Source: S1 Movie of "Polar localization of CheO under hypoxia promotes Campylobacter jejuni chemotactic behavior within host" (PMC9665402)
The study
C. jejuni is a gut bacterium with one flagellum at each pole. The authors delete cheO (CJJ81176_1265), a gene of previously unknown function, in strain 81-176 and compare the mutant with wild type in mouse colonization, in soft agar and in liquid.

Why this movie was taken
It is part of the first phenotype screen of the mutant, to look at single cells in liquid as well as spreading in soft agar. All cells are ΔcheO; there is no wild-type panel in this file. Single panel, greyscale light microscopy, 100× objective, with no fluorescent marker mentioned. For swimming measurements the paper describes cells grown microaerobically on blood agar, diluted in BHI medium and placed under a coverslip; the caption does not confirm these details for this movie. The printed clock runs from about 01.385 to 58.146, apparently seconds (unit not printed, first value blurred), over 244 frames, or about 0.23 s apart. Scale bar 10 µm.

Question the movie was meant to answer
How do cells lacking cheO behave in liquid, and do they swim?

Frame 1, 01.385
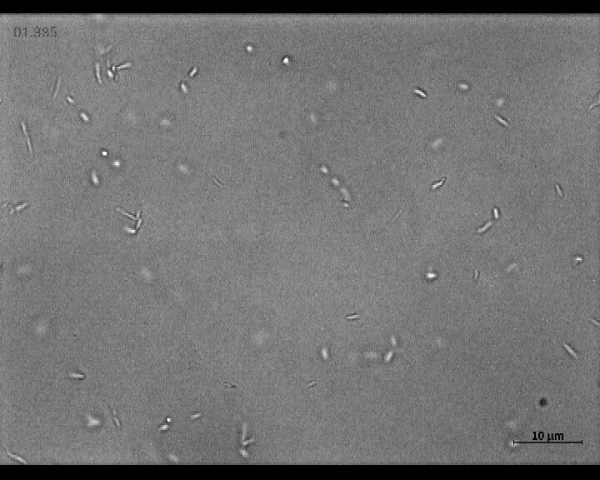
Each rod here is a ΔcheO *C. jejuni* cell suspended in liquid, normally a small spiral bacterium with a flagellum at each pole. In wild type, ion flow through the motor's stators turns both flagella. In other work on strain 81-176, the leading filament wrapped around the body in nearly half of cells in broth, and in more at higher viscosity, while the trailing one pushed; the two swapped roles when wrapped cells reversed (PMC7332011). The chemotaxis proteins control those reversals: receptors regulate the kinase CheA, which phosphorylates CheY, and CheY-P acts on the motor switch.

Removing CheO could leave cells without working flagella, with motors that turn poorly, or with good propulsion but faulty steering. Any of these could reduce spreading in soft agar, as could slow growth, so watching single cells in liquid helps separate them.

At this moment the mutants are mostly separate rods about 2 µm long, with a few longer ones, so losing CheO has not prevented rod-shaped growth. Cells lie at several depths, some sharp and others blurred; compact bright spots may be rods seen end-on or rounded cells. Some cells touch in small groups, and a short row mid-field may be unseparated daughters or just neighbours. The flagella are not resolved, and one frame cannot tell swimming from drifting or stuck cells.

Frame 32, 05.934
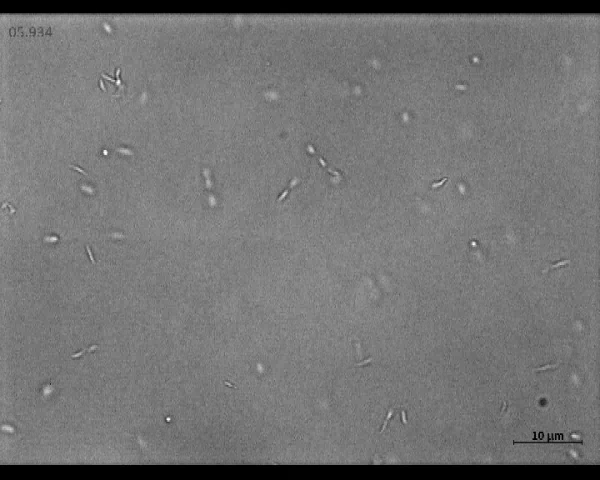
Most ΔcheO cells are on the move: over these 7.3 s (the clock first runs down from 1.385 to zero, then up) nearly all the free rods have left their places and others have arrived. A few cells hold their positions, including a rod right of centre and a small one near the bottom, probably stuck to the glass, so the stage has not shifted. Such rapid turnover argues against a wholly immotile population and probably reflects working flagella, though flow could contribute.

Linked cells show turning forces more clearly. The mid-field row first swings through one full clockwise turn in about 2.5 s, far faster than Brownian turning of so long a body, then only rocks and bends. The upper-left cluster stays within a few micrometres of its place but points a new way at every quarter-second view, its arms sometimes smeared into arcs, as flagella working around a shared attachment would make it. A free row travels about 20 µm along a fairly straight path at roughly 6 µm/s, by slow swimming or drift. Both rows stay intact, so their cells are probably joined, by incomplete separation or adhesion. Reversal rates remain unresolved here.

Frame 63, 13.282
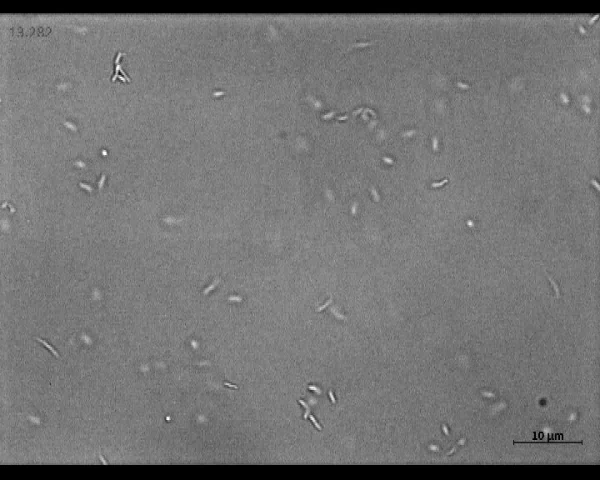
The upper-left ΔcheO cluster turns as one body and then stops abruptly. Its outline comes back to the same orientation about every second, so it makes roughly one turn per second or more, in a sense the sampling cannot settle; from about 13.05 s it holds one orientation. Flagella working around an attachment would explain the turning, and a second contact with the glass, or motors stalling together, the stop.

Elsewhere almost every free rod has again been replaced, while a few held cells mark a steady stage. The rod right of centre, which I called stuck, is better described as tethered: it stays in place but pivots. Most of its steps are small, but just after 9.96 s it swings by 80-100° within half a second as another cell crosses it, so I cannot tell whether it completes half a turn or only rocks.

The mid-field row stays near its place while swinging and bending until about 12.8 s, when a file of three arrives at its end; it now lies curled, with other cells against it. Steady flow should trail these held groups in one direction, yet their orientations keep changing, so flagellar thrust looks more likely. Whether swimming speed or reversal is normal remains open, especially without wild type alongside.

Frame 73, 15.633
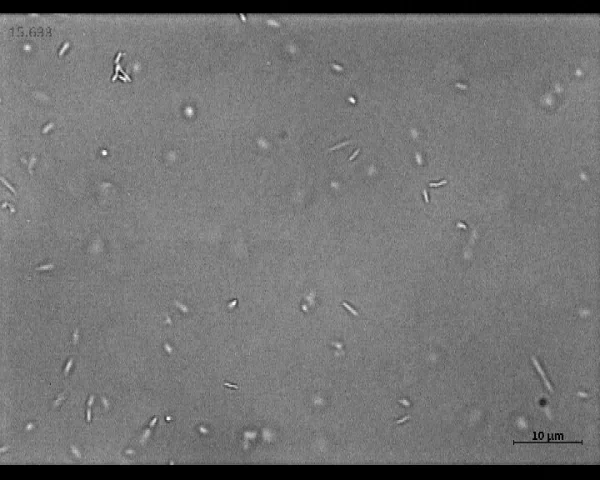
Fast swimming by ΔcheO cells is now the best reading: many rods cannot be matched even between views about a quarter-second apart, which suggests speeds of tens of µm/s, well above the row's earlier 6 µm/s. Other rods barely move beside them. One apparently free cell right of centre drifts under about 2 µm in nearly 2 s, so bulk flow cannot explain the traffic. Working flagella probably do, with the slow cells idle, weakly driven or attached.

The upper-left cluster stays frozen in one orientation throughout these 2.4 s. It does not even rock, as the tethered rod still does, so it is probably pinned at more than one point rather than held by one turning flagellum. A slow cell below the tethered rod moves only about 1 µm while alternating between a compact spot and a short rod, supporting the idea that some spots are rods tipped end-on.

The mid-field row, which had kept together since the first view, is replaced within a quarter to half a second of the collision by separate rods and spots; it probably broke apart, or tilted out of focus, after meeting the other file. Steering remains untested.

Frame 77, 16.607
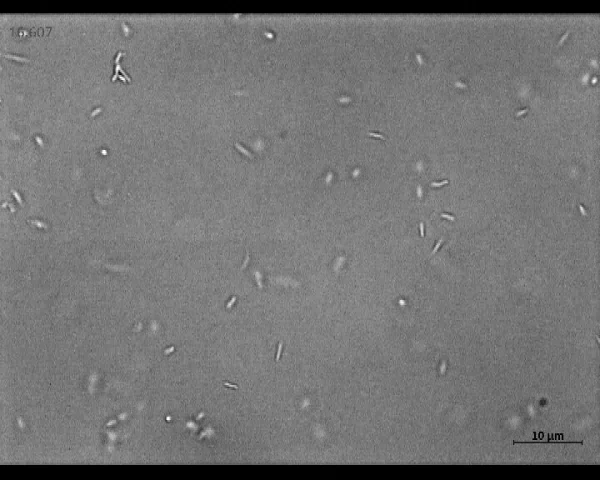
A long ΔcheO cell beside the dark speck now gives direct evidence of propulsion: it glides lengthwise about 10 µm in half a second, or roughly 20 µm/s, before it can no longer be followed. Its path curves only slightly and shows no stop or reversal, though half a second is too short to judge steering. Travel along the body axis fits flagellar thrust, supporting the fast swimming inferred earlier. Its apparent 5-6 µm length may include blur from moving during the exposure, so I would not take it as a division defect.

Other cells remain slow. Left of centre, one rod turns clockwise through about 100° in a second while shifting only about 1 µm; weak motor torque or Brownian turning of an idle cell could explain this. The tethered rod only rocks back and forth, and the upper-left cluster keeps its shape. The population is therefore mixed, but the cause of that difference is unresolved.

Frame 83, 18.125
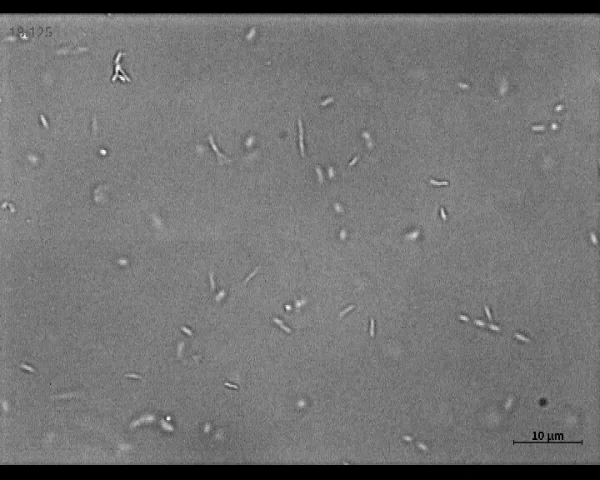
A file of four ΔcheO cells crosses the lower right at roughly 20 µm/s, covering about 16 µm in three-quarters of a second with no visible stop or reversal. Its members keep nearly the same spacing, so the closely spaced front three are probably joined or adhering. The fourth trails across a visible gap and may simply be swimming behind. This is stronger evidence for sustained flagellar propulsion than the earlier row at 6 µm/s, and it shows that swimming in company need not be slow.

Bulk flow cannot account for it: near the lower centre, a free rod shifts only about 1.6 µm in 1.5 s while swinging through roughly 90° and apparently back, as an idle or weakly driven cell might. Around the bright spot near the bottom, cells gather, form bent lines, then mostly disperse within this interval, so such groups can be brief encounters rather than failed separation. The upper-left cluster and the tethered rod stay put. Normal steering remains untested.

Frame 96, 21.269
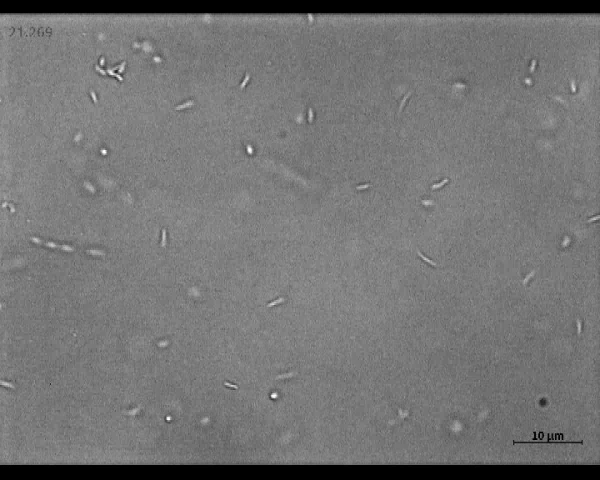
The ΔcheO file of four sustains its propulsion: it travels about 63 µm in 3.1 s, nearly the whole field, again at about 20 µm/s. Its course is almost straight, with no visible stop or reversal. It blurs midway and sharpens again, so it probably also changes depth. A compact cell ahead of it shifts under 2 µm in over a second as the file approaches, so bulk flow is not carrying it. Flagella must therefore turn effectively without CheO, and this group can hold a direction for seconds. Several motors in one file may steer differently from a single cell, so this does not establish a low reversal rate.

The fourth member keeps its gap throughout, so I was probably wrong to suggest it simply swims behind; all four are more likely linked, or are parts of one long spiral filament.

The upper-left cluster, motionless for nearly 6 s, starts turning again at about 19.3 s, just after two cells in line run into it. The new cells may have pulled it free or added working motors, or the timing may be chance. The tethered rod still only rocks, and a rod near the bottom stays fixed, so the stage is steady.

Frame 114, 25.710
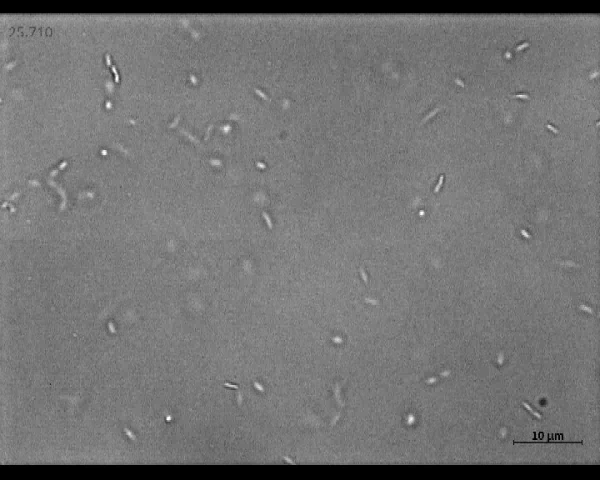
A second linked ΔcheO group shows that sustained propulsion is not peculiar to the first file. A file of three swims from the left to the right side of the field, about 54 µm in 3 s. It averages close to 20 µm/s, along a gently bending course with no resolved reversal and with almost constant gaps, so several flagella may share the work.

Another straight file of four behaves differently. It enters at the lower right at roughly 12-15 µm/s, halts beside the dark speck near 23.1 s, slips back about 1 µm over the next half-second, then swims on along a new heading at about 10 µm/s. Motors reversing together could do this; so could motors opposing one another or contact with the glass.

The upper-left cluster keeps turning, freezes again from about 24.0 to 24.5 s, resumes, and within the last half-second gives way to two end-to-end rods, with a blurred body and a bright spot in line below. Either a folded chain opened or some cells left.

The tethered rod turns roughly 45° counterclockwise, opposite to most of its earlier steps; Brownian turning or motor switching could do this. One compact cell low in the field drifts only about 6 µm in 4.4 s. Steering remains untested.

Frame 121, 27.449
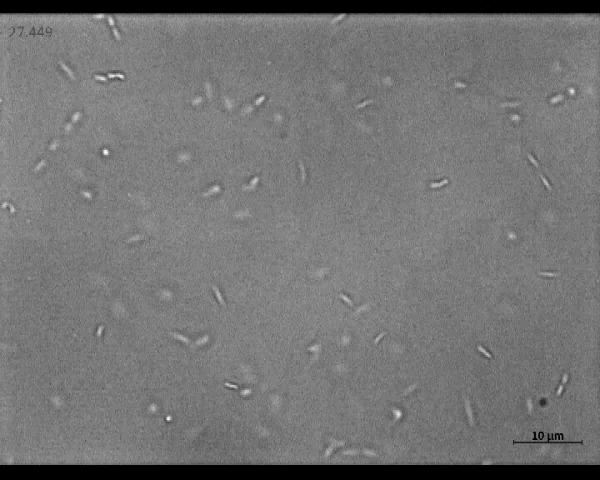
A flagellar motor is probably spinning the upper-left ΔcheO pair around a point of attachment. The two end-to-end rods stay within about 2 µm of their place while turning clockwise as seen here by nearly 290° in 1.7 s, about half a turn per second. Every resolved step runs the same way, which Brownian turning would rarely produce, although faster spinning between views cannot be excluded. The blurred body and bright spot beneath the pair have gone, so I now favour departing cells over an unfolded chain in the earlier loosening.

The tethered rod behaves differently: it swings about 50° clockwise, roughly undoing its last turn, more like a loosely held idle cell or a motor working against a springy attachment.

On the left, a straight file of four, crossed for a moment by a separate curved group, advances at only about 4 µm/s with nearly fixed spacing. Linked cells therefore differ in speed too, perhaps because their motors pull together less well. One direction of spin for under 2 s does not show that switching is impaired.

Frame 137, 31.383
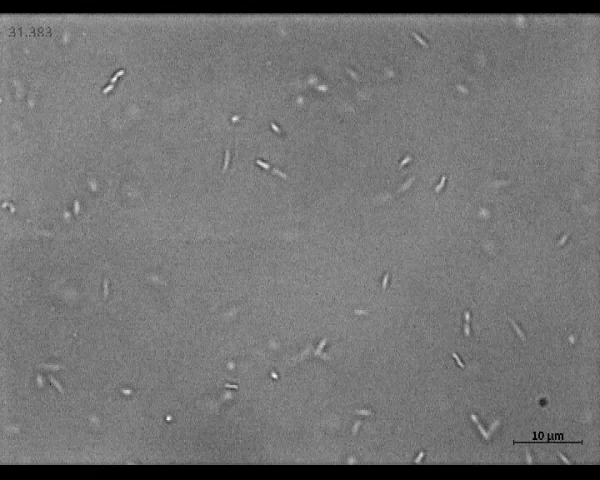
The attached ΔcheO pair keeps spinning, so its motor delivers torque for seconds rather than in a brief burst. Its slightly longer member lets me follow one end: the orientations fit nearly two more clockwise turns in 3.9 s, still about half a turn per second, while the pair stays within a micrometre or two of its place. Including the earlier turns, I see no resolved reversal for over 5 s, although the sampling could miss brief ones. The slow rate probably reflects the drag of two bodies near the glass; one pair says little about the mutant's switching.

The tethered rod again swings both ways, ending about 45° counterclockwise, as a loose attachment would allow.

A compact bright body left of centre, fixed since the first view, is last seen at 30.4 s and is gone a quarter-second later, perhaps an end-on cell that broke free. Elsewhere free rods keep replacing one another, so swimming continues, but steering remains untested.

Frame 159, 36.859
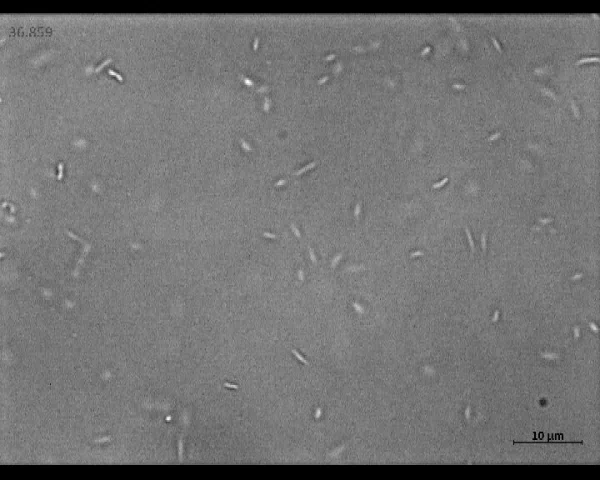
The spinning ΔcheO pair loses its partner. Until about 35.4 s every quarter-second view advances it clockwise at 0.4-0.5 turns per second, so one motor has driven it through at least four turns since 26.5 s without a resolved reversal. Then the two rods separate, and by 36.1 s only one is sharp; it keeps changing direction in place, in larger steps as its smaller drag would allow. A fainter rod now lies at an angle to it.

A linked pair, a long rod with a small companion, swims in near mid-field from 35.6 s, small cell leading. It covers about 8 µm in a quarter-second, roughly 34 µm/s, halts for about half a second, then advances another 6 µm in the same general direction and halts again.

Other contacts are brief. Free cells touch the tethered rod twice and the held rod low in the field once, and each is gone about a second later, arguing against strong general stickiness. On the left, one free rod drifts only about 4-5 µm in 3.7 s, near what diffusion or weak propulsion could give. Mixed activity therefore persists without CheO; steering remains untested.

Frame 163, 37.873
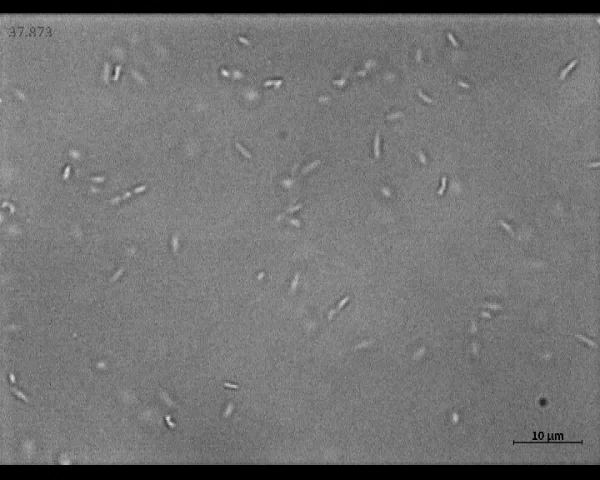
The linked pair of ΔcheO cells near mid-field gives the first good candidate for reversal. Having come in small cell first, it now moves about 4.5 µm back along the same axis with the long rod leading, then slips about 3 µm the other way within the next quarter-second and almost stops. Both cells keep their lengths and spacing, so a different pair arriving is unlikely. Motors changing rotation would explain this; so would two joined cells taking turns to push harder, or recoil on an attachment. It therefore suggests but does not prove that switching works without CheO.

Propulsion is clear elsewhere. On the left, a linked group swims about 11 µm along a gently curved path in 1 s and ends as a straight file. Another pair brushes past the tethered rod and probably continues at about 40 µm/s. That rod keeps its angle through the contact, then turns about 40° counterclockwise half a second later, so the collision did not directly turn it.

The upper-left cell left by the spinning pair still turns in place, but its steps are now too large and irregular to give a direction.

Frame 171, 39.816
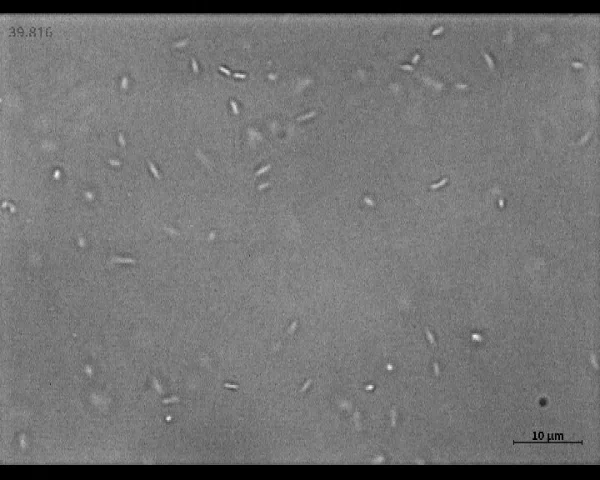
The mid-field ΔcheO pair turns back once more: it moves about 4 µm along its axis with the long rod leading in a quarter-second and about 3 µm more in the next view, before it can no longer be followed. Having arrived small cell first, it leaves the way it came. Repeated changes of direction favour motor switching over recoil, although two joined cells could also take turns to dominate.

The upper-left spinning site empties: its last rod shifts aside from about 38.6 s and is gone by 39.1 s, so that attachment was reversible. A second end-to-end pair, about 17 µm further toward mid-field, now holds its place. One of its rods stays almost fixed while the partner swings about 40° clockwise and back over 1.9 s, as if hinged to an anchored cell.

The tethered rod keeps roughly its steep angle while a free cell touches it, and turns about 50° clockwise only after that cell has gone, so contact is an unlikely cause. A bent cell covers the fixed bright spot near the bottom for two views and is then gone with the spot unchanged, probably a passing cell pressed against it. Most free rods are replaced again, while a few barely shift.

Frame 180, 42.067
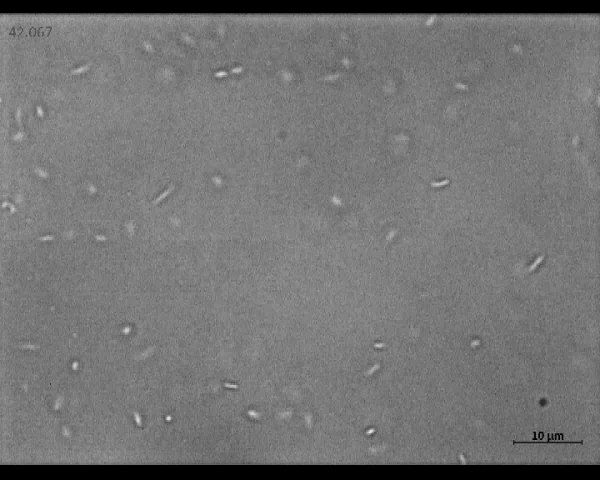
The second attached ΔcheO pair shows no sustained rotation. Its two rods straighten into line and turn together, about 30° counterclockwise, mostly in the last second. That weakens my view of one fixed cell with a hinged partner. A motor could have nudged it, but the turn is slow enough for Brownian turning or a relaxing attachment, and it says nothing about switching because this pair was never seen to spin. The old spinning site holds no sharp cell.

The tethered rod swings about 30° counterclockwise within half a second, then eases back about 50° over the next 1.8 s. A fast push followed by slower return would suit a brief motor pull against a springy tether, though chance rocking could look similar.

Near the attached pair, single cells meet in twos and threes and part again within about half a second, none of them joining it, so contacts between free cells remain brief. A compact mid-field cell travels only about 6 µm in 1.5 s, then edges back slightly. Weak propulsion fits that drift better than diffusion alone, but the small return is not a convincing reversal.

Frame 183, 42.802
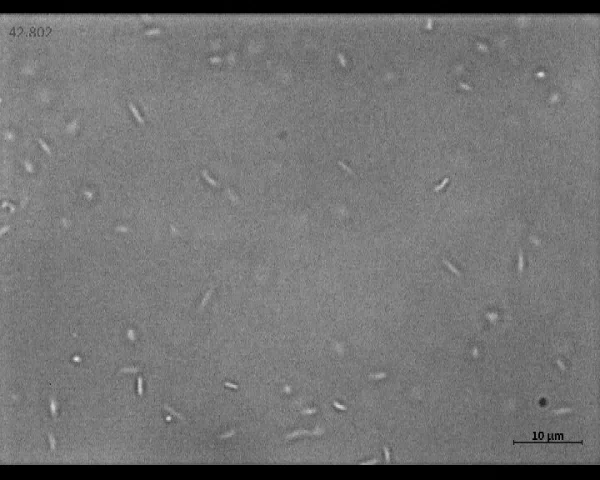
A single ΔcheO rod in the lower left now offers a candidate reversal of its own. It edges about 1.6 µm lengthwise, away from the cells above it, over half a second, then appears about 6.5 µm back along nearly the same axis a quarter-second later, roughly 26 µm/s, with its length and sharpness unchanged. A change in motor rotation that swaps the roles of its polar flagella would explain this, but so would an idle cell starting up or another rod taking its place.

The second attached pair is probably coming loose. It shifts about 2 µm in total and loses focus over the last half-second, with its two rods still end to end. Another cell passes just beneath it before the blur, but need not have caused the release; the pair may instead be tilting up on a remaining attachment.

The tethered rod turns about 35° counterclockwise over half a second, then holds that angle without easing back. The elastic return I suggested earlier is therefore not a consistent feature.

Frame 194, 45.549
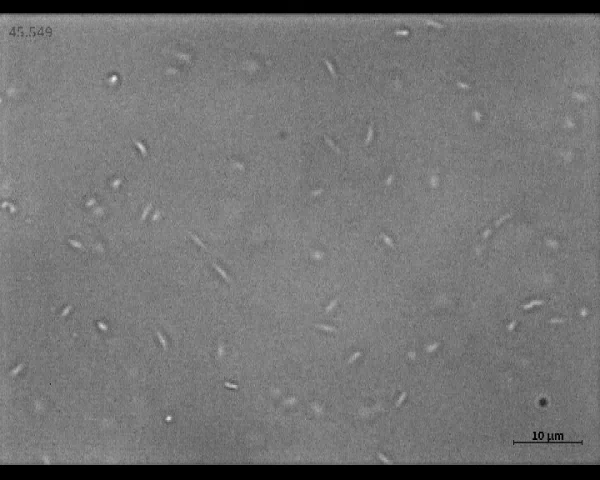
The lower-left ΔcheO rod goes on swimming after its turn-back: it can be followed for about a second more along a curved path, at roughly 17-24 µm/s and nearly the same length. That makes another rod taking its place unlikely, so this is probably a true single-cell reversal, or at least a restart in the opposite direction.

At the old spinning site a rod arrives at about 43.05 s and stays. Its orientation changes at nearly every view and from about 44.5 s its centre jumps from one side to the other within about 1.5 µm, as a cell turning around an anchored end would; the views are too sparse to give a rate or sense.

Other attachments are loosening. The tethered rod steepens by about 30° counterclockwise by 44.28 s, then loses focus and ends as a blurred spot about 1.3 µm away, either tipping upright on its anchor or leaving. The second pair has probably detached: a matching, shape-changing group drifts about 6 µm in 2.7 s, slowly enough for weak thrust. A compact lower-left cell stays put until 44.54 s, briefly shows as a short rod, and is gone half a second later, as a freed end-on cell would be.

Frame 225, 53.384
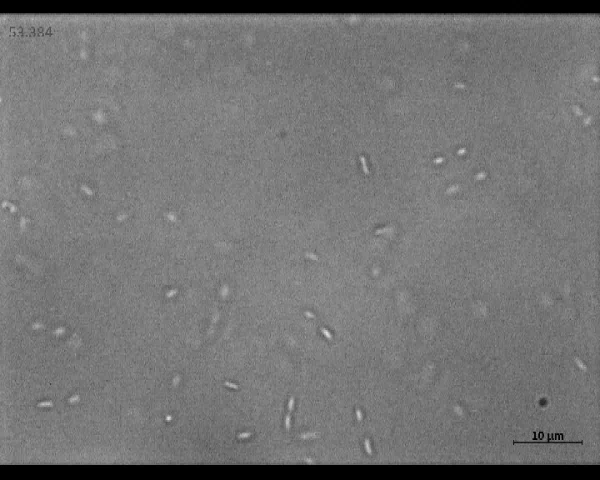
ΔcheO cells are still motile late in the recording: nearly every free rod is replaced over these 8 s, while the held rod low in the field, the bright spot beside it and the left-edge cells keep their places. The held rod also keeps its angle, so it is probably stuck along its length rather than anchored by one turning flagellum.

Attachment remains reversible. The tethered rod's blurred remnant moves off and is gone by about 47 s, so release now seems likelier than tipping upright. The rod turning at the old spinning site blurs and leaves at about 47.3 s. One lower-left rod stays within about 2 µm for over 4 s while rocking both ways through some 80° or more, as a loosely held or idle cell would, then is gone by 50.4 s.

On the right, several cells crowd together around 48 s, but that area is almost empty of sharp cells by 53 s, so they have dispersed or changed depth rather than formed a lasting aggregate. Steering remains untested here.

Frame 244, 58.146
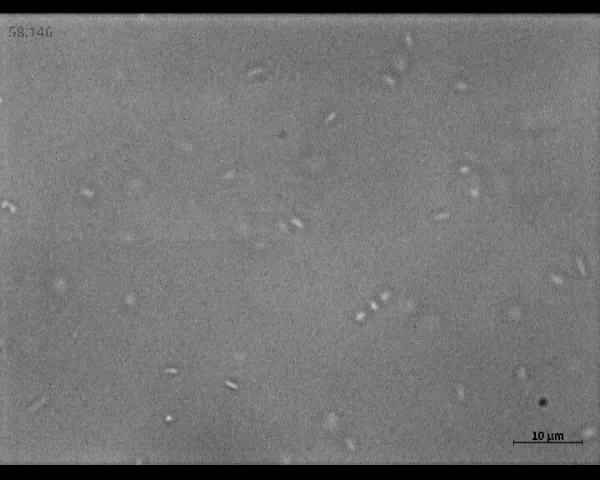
ΔcheO cells swim to the end of the recording: almost every free rod is replaced again, while the held rod low in the field, the bright spot beside it and the bent body at the left edge stay put. A file of three compact cells comes into focus below mid-field within the last three-quarters of a second while moving only about 6 µm, so it probably rose or tilted into this plane rather than arriving at speed.

Fewer cells now lie in this plane: sharp bodies have fallen to under 20, from about 50 at the start, although the held cells are no less contrasted than they were then, so defocus alone is an unlikely cause.

Linked cells still differ in speed. Near the top, what looks like one end-to-end pair moves about 12 µm in 2.5 s, slowing from roughly 6 to 3 µm/s before it blurs, perhaps because its motors pull together poorly. New attachments also form: above the bright spot, a rod arrives by 54.1 s and stays for 4 s, rocking both ways, probably held loosely at one end.

CheO is therefore not essential for flagellar propulsion in liquid. The few back-and-forth moves seen suggest that direction can still change, but without wild type their rate, the speed and chemotactic steering cannot be judged.

